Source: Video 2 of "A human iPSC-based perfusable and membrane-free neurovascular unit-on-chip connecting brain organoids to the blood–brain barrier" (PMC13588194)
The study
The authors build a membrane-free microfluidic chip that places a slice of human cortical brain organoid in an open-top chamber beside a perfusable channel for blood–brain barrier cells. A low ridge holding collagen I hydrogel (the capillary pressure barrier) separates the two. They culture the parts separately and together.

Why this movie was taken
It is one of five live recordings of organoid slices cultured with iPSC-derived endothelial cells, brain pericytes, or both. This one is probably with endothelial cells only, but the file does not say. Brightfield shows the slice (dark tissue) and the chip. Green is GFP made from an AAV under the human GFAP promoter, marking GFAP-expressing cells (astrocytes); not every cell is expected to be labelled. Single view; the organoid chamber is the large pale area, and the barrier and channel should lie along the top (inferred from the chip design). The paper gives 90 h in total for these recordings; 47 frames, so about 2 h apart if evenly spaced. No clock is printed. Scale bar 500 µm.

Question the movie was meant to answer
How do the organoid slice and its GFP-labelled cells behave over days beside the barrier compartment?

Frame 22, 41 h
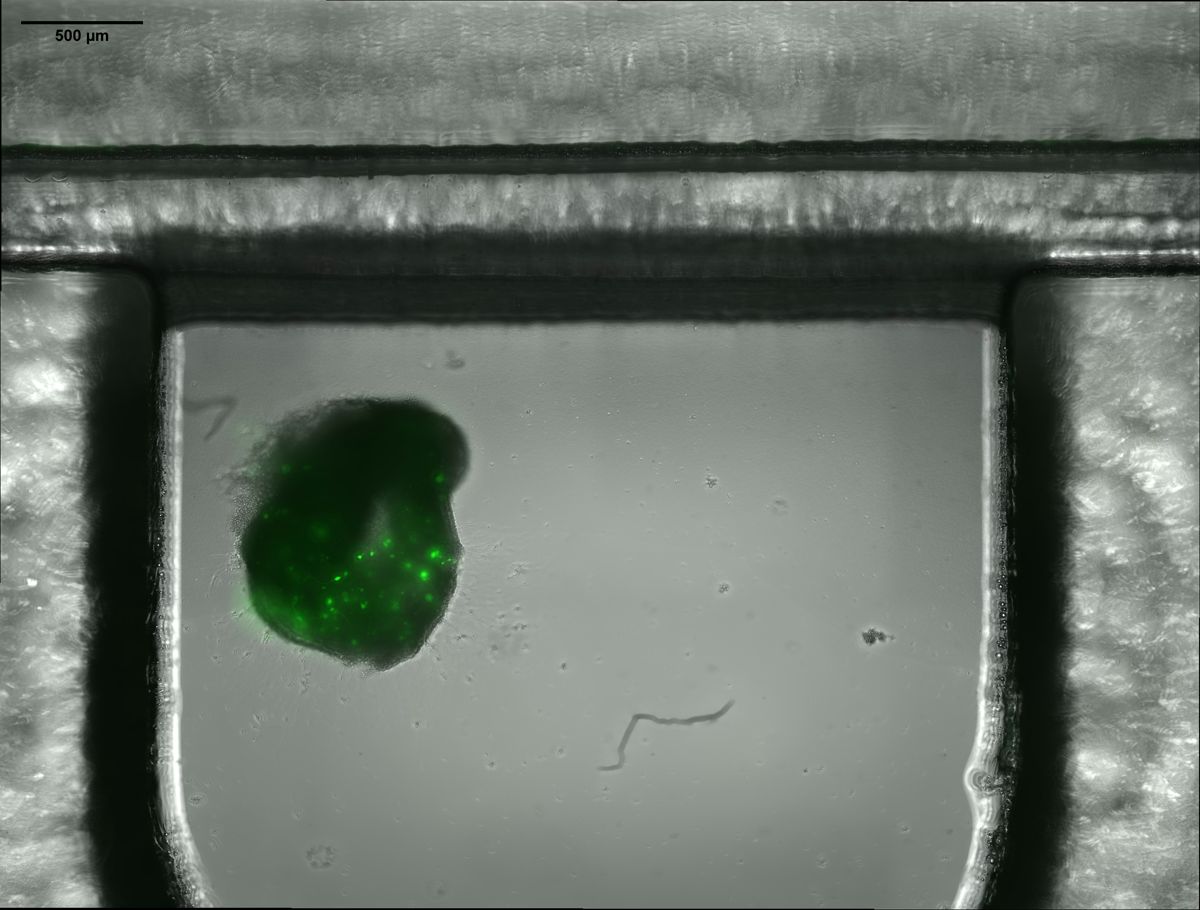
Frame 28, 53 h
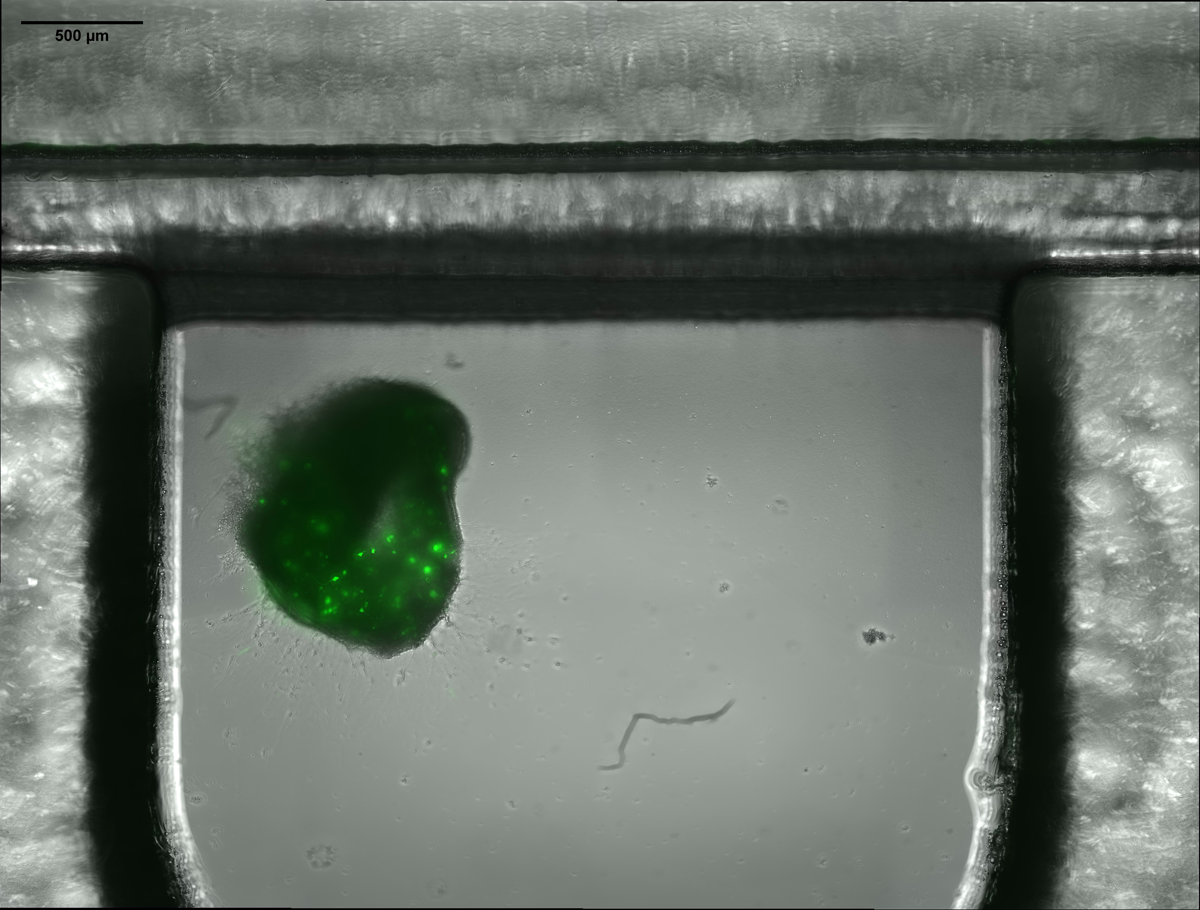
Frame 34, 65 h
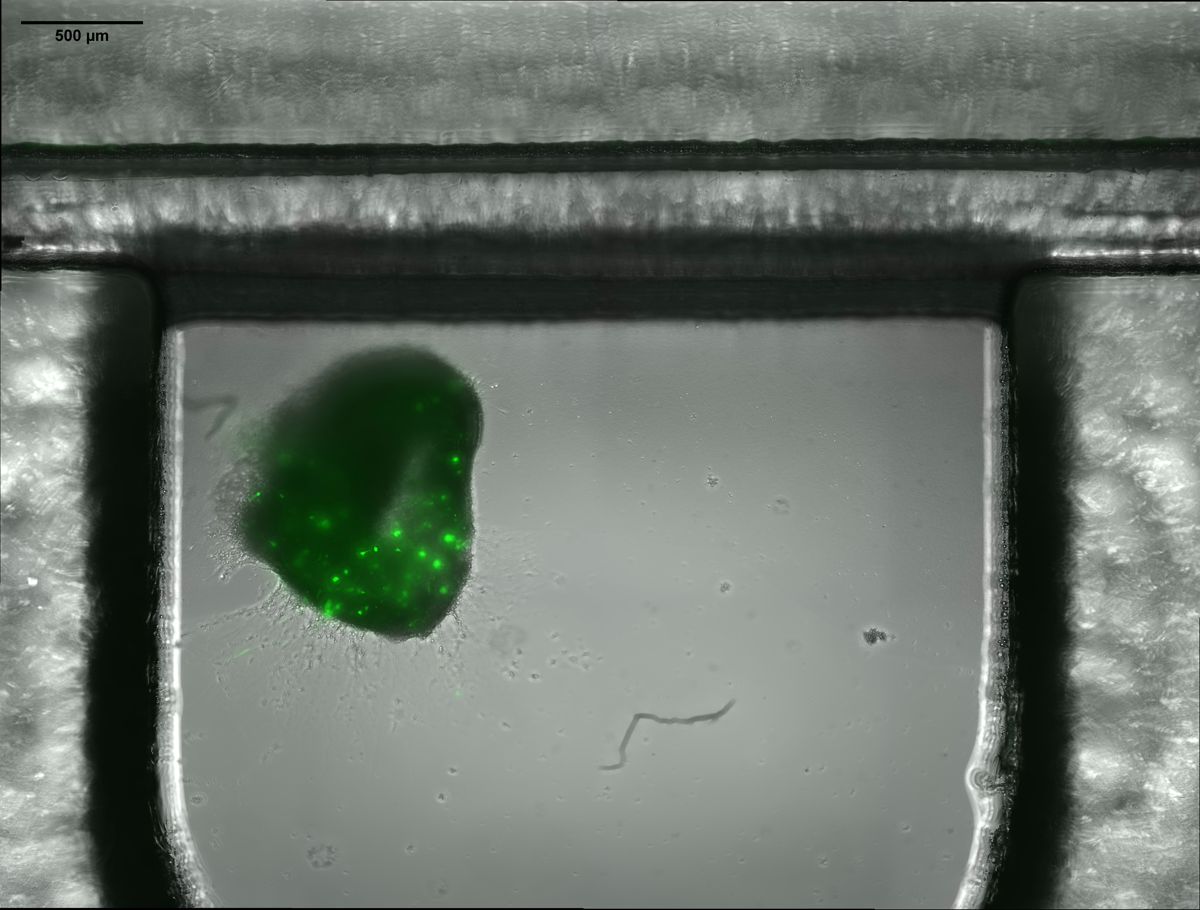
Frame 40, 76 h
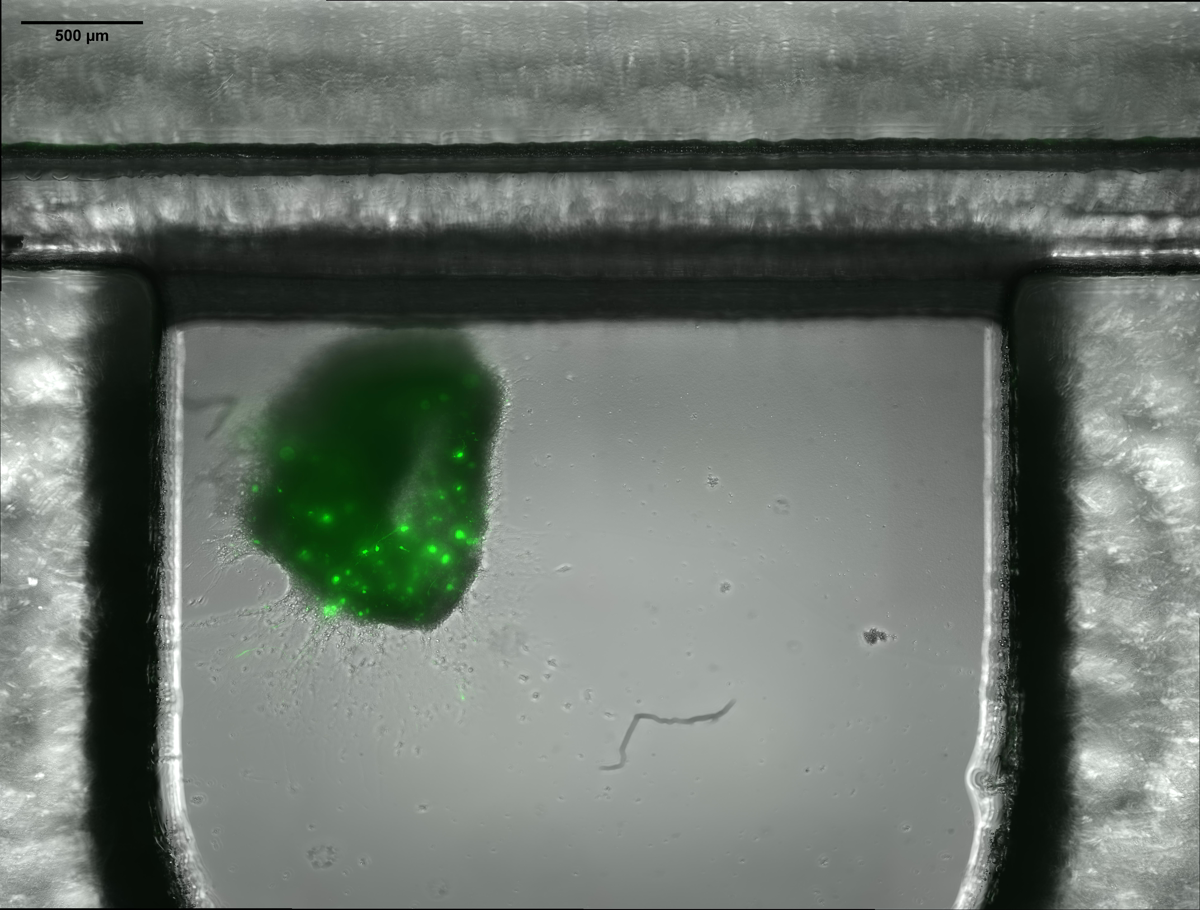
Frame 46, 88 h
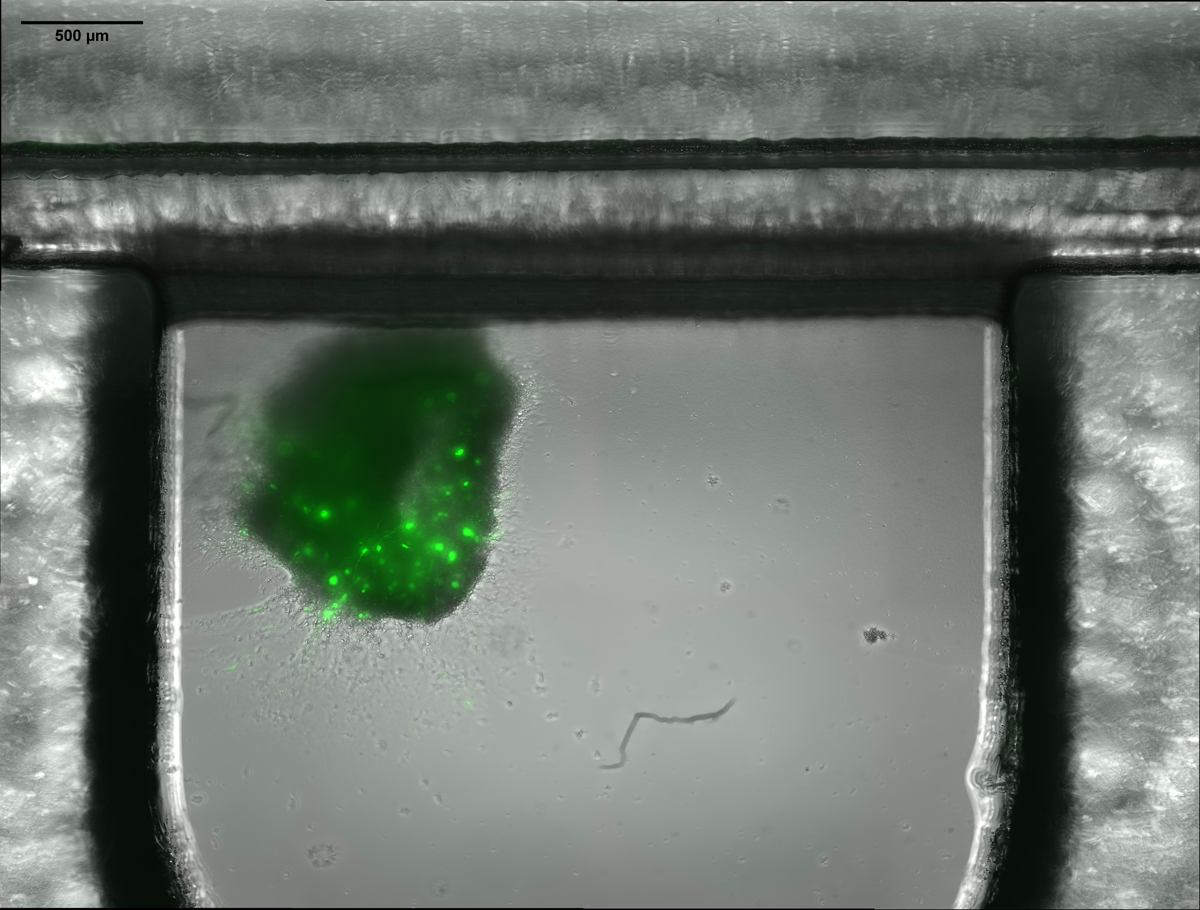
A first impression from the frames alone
The tissue body travels opposite to its most visible outgrowth. Frames: the dense fan of strands and the clearest emigrating GFAP-reporter cells point away from the barrier, yet the far end retreats and the lobe advances toward the barrier. Established: attached explants are commonly pulled by the cells at their edges. A slice withdrawing from its own largest attached halo is therefore unexpected. Inference: the strands may carry little force (neurite-like), may be pushing, or may be laid down as trailing fibres while the body moves by another route. Body movement and cell emigration would then be mechanically separate behaviours.

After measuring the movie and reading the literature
Brain slice moves unevenly away from its outgrowth
A lab-grown brain slice does shift toward the barrier while its densest fan of outgrowing cells points the other way, but it does not move as one piece: the points tracked next to the fan hardly move, while the rest shifts and stretches, so nothing here shows that the fan pushes or lacks grip.

What cannot be tested comes first: the movie has one focal plane and no force measurement, so neither the cause of the movement nor the fan's grip can be decided. It is one slice.

The reader's direction is right. With the stage still from frame 16, 38 of 39 landmarks inside the slice move toward the barrier, by a median of 93 um. The lobe front advances at least 340 um to the wall and the far edge withdraws about 287 um at one column, while the dense strands lie on the far side. The paper already says in words that the 'entire' slice moved in Videos S2, S4 and S5.

What fails is movement as one body. Beside the lower-left fan root, 9 of 13 points move less than 50 um; elsewhere 1 of 26 does, and two other template sizes agree. The far edge closes on these points, the median gap falling from 80 to 24 px, and 4 of 13 end outside the dark outline. So part of the retreat there is the rim compacting or dispersing; at lower right it is real. The slice also lengthens along the barrier by about 0.27, its outline area grows 27% after frame 28, and its right border becomes granular.

I read this as uneven spreading and shifting that lags at the fan root, about 50% likely. A check went partly against it: the still points are also the sharper ones (0.92 against 0.51), as expected if they were basal cells on glass with bulk tissue sliding above. That rival is now at 25%. The lobe also blurs at its front, and Fig. S1B shows gel curving into the chamber, so tilting or climbing probably contributes. Some retraction came in frames 1-14. A pushing or mechanically separate fan is least favoured, since points beside it move least, but it is not excluded.

Clear retreat from a dense fan repeats in 0 of 4 other slice movies; S4 is nearest (median 23 um). Stretch along the barrier occurs in S4 (+0.29) and S5 (+0.22), not in S1 (-0.02) or S3 (-0.08). This does not explain which slices the paper calls moving: S1 shifts 61 um barrierward, more than S4 or S5, and S3 shifts away.

The remaining novelty is small: a reported movement shown to be uneven, least beside the fan. Neural aggregates that move while glia emigrate are known, as are clusters that wet on one side and dewet on the other in theory. A confocal time-lapse would decide.

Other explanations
1) Bulk tissue sliding or shearing over basal cells stuck to the glass (about 25%): for, the still points are the sharper ones; against, the sharpness link is weak within each region. 2) Lobe tilting, lifting or climbing the collagen meniscus (about 15% as main cause, 50% as contributor): for, top-edge blur with sharp debris, and Fig. S1B shows gel curving into the chamber along the barrier; against, in-plane shifts of tens of px on the right, where the border comes into focus. Close to the reader's own refutation condition. 3) Rounding or contraction of a fresh slice (about 5% as main cause, contributes early): for, f1-14 retraction, S3 shrinks; against, area grows after f28. 4) Fan pushing, or body locomotion independent of the fan (about 5%): for, direction, 38 of 39 landmarks; against, points beside the fan move least. 5) Stage drift (under 2%): debris is fixed.

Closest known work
Nearest: PMC13588194 (opened): the same movie, barrierward movement of the 'entire' slice already reported. What is left: the movement is uneven, least beside the fan. PMC10557225 (opened in part): enteric neurospheres with radial outward GFAP+ migration, and neurospheres and ganglia that are motile; same, neural aggregates move while glia emigrate; differs, ganglia move along neurite bundles. PMC8786814 (opened in part): theory in which one edge of a cell cluster wets while the other dewets; differs, thin monolayers on a stiffness gradient. PMC5691206 (abstract only): aggregate spreading on adhesive substrate. PMC6728047 (abstract only): asymmetric neurite outgrowth from explants; no body movement mentioned.

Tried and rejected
My first title, that the slice is not retreating, was too strong: 38 of 39 landmarks move barrierward. 'Fixed anchor' withdrawn: root points range from -23.5 to +8.9 px in y and sharpness is a confound. Stretch as the explanation of the paper's 'moved' movies is not established: it is positive in S2, S4 and S5, but S1, not named as moving, has a larger barrierward median (61 um) than S4 (23) or S5 (8). Texture profile for the fan front failed (hit the image border). First outline measure was clipped, redone. Loose landmark linking replaced by forward-backward tracking; a check is still the only source for the two outlying GFP points. Frame-1 edge widths invalid. Fan onset cannot be dated (focus change). No outgrowth pulling at the lobe front could be resolved. LC-OLF copies not opened.

